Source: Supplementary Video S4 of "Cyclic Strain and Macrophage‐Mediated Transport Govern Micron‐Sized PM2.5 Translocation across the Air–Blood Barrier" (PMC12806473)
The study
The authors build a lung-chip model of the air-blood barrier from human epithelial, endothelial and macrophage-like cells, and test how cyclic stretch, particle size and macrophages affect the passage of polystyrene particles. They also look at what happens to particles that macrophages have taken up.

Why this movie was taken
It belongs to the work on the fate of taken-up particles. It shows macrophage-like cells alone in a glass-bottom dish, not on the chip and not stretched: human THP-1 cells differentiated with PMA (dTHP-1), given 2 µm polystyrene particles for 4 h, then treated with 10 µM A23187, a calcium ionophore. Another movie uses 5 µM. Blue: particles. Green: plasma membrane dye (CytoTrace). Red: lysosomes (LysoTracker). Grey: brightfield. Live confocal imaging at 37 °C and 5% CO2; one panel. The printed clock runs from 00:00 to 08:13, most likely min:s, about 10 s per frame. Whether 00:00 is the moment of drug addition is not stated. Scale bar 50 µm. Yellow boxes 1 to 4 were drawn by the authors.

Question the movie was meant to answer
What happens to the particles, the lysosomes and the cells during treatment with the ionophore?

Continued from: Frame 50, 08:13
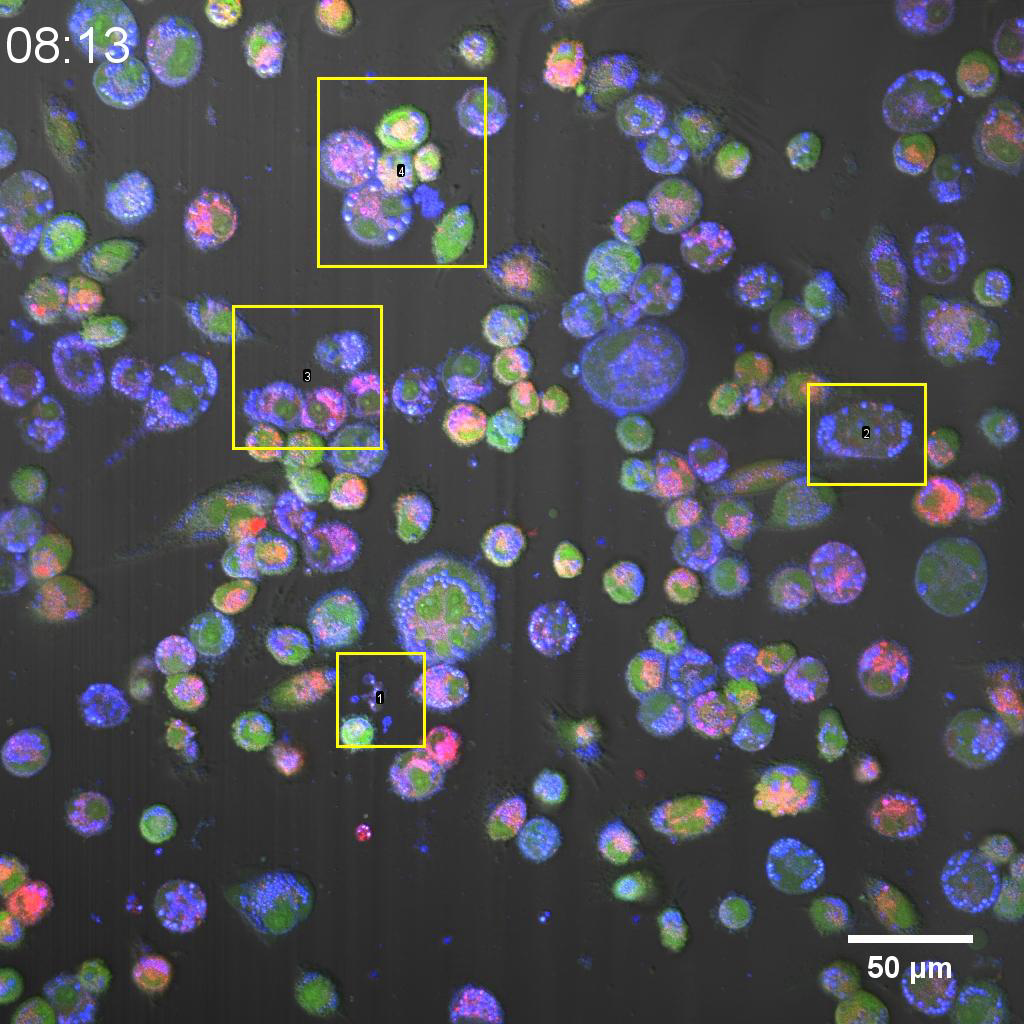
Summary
Macrophage-like cells store indigestible polystyrene in membrane compartments that normally mature by fusing with acidic lysosomes. A23187 carries Ca2+ into the cytosol; excess probably weakens the cortex and disrupts volume control. At 00:00 most cells are particle-laden, many hold LysoTracker, and spindle-shaped cells are spread, although some cargo already lies outside cells. From 01:10 individual cells swell. By 02:20 a cell right of box 3 is ballooning around its particles, and its margin is a continuous line by 03:31, when new failures briefly slow. Cell dye drops abruptly in the upper box 3 cell (04:11 to 04:31), in a cell below it (05:32 to 05:42) and, after slower paling, in its right-hand cell (06:22 to 06:42). Losses within 10 to 20 s suggest sudden permeabilisation, yet particles remain in place. Processes and glass-level particle patches fade together from about 05:00, so a rising focal plane contributes to the apparent retraction. By 08:13 rounded, swollen cells are widespread, but many neighbours still hold cell dye and LysoTracker. Failure is therefore asynchronous and incomplete.

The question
The movie answers this partly. Cell damage is clear: cells swell, round up and lose dye (box 3 at 00:00, 04:41 and 08:13; box 2 at 02:20 to 08:13). Most particles stay with swollen or leaky cells. LysoTracker falls or breaks up in some cells but persists in others, so discharge, leakage, neutralisation and dilution remain unresolved. In fibroblasts, A23187 makes lysosomes fuse with the plasma membrane but mostly release their content only partly, through narrow pores (PMC439782), so lysosomes could discharge without freeing a 2 µm bead. The best release candidate is box 1: from 01:10 a LysoTracker-positive cluster grows stepwise beside a swelling cell into rings about 5 µm across, which fits expelled compartments or shed blebs. Ca2+ ionophore also makes lymphoma cells shed smaller vesicles (PMC3918691). The box 4 clump has no LysoTracker and fades in from blur at about 02:00, so settling or drift fits better. No particle is seen leaving a cell, so exocytosis is neither shown nor excluded. In the paper's 5 µM movie most cells keep their outlines and fringes over the same eight minutes, which suggests a dose effect, but it is another field and no untreated control.

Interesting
1. From about 02:20 to 08:13 particle-channel signal rises across most cells while the background stays flat; beads sharpening into focus explain part of it. Diffuse signal also fills bodies and margins, clearest in the ballooned cell right of box 3. Cells in the 5 µM movie gain far less. A23187 is itself fluorescent in the ultraviolet-blue range, so this could be ionophore in membranes; leached particle dye, cell autofluorescence or scattered bead light are alternatives. Confidence: high in the signal, low in its cause. Test particle-free cells with A23187, and loaded cells with ionomycin.

2. Particles become arranged along the rim in some swollen cells, especially in box 2 by 05 to 08 min, but stay central in the ballooned cell. Cortical or cytoskeletal tethering may differ between cells, or more of the rim may come into focus. Confidence: moderate. Image volumes with actin, microtubule and LAMP1 markers.

3. Cell dye fills cell interiors and persists in round, nucleus-like areas as the surrounding cytoplasm pales, as in box 4's lower cell at 08:13. That is unexpected for a pure membrane stain. Nuclear binding could retain it after cytoplasmic leakage, or dilution could be uneven. Confidence: moderate to low. Add a nuclear stain and propidium iodide, and track individual cells.

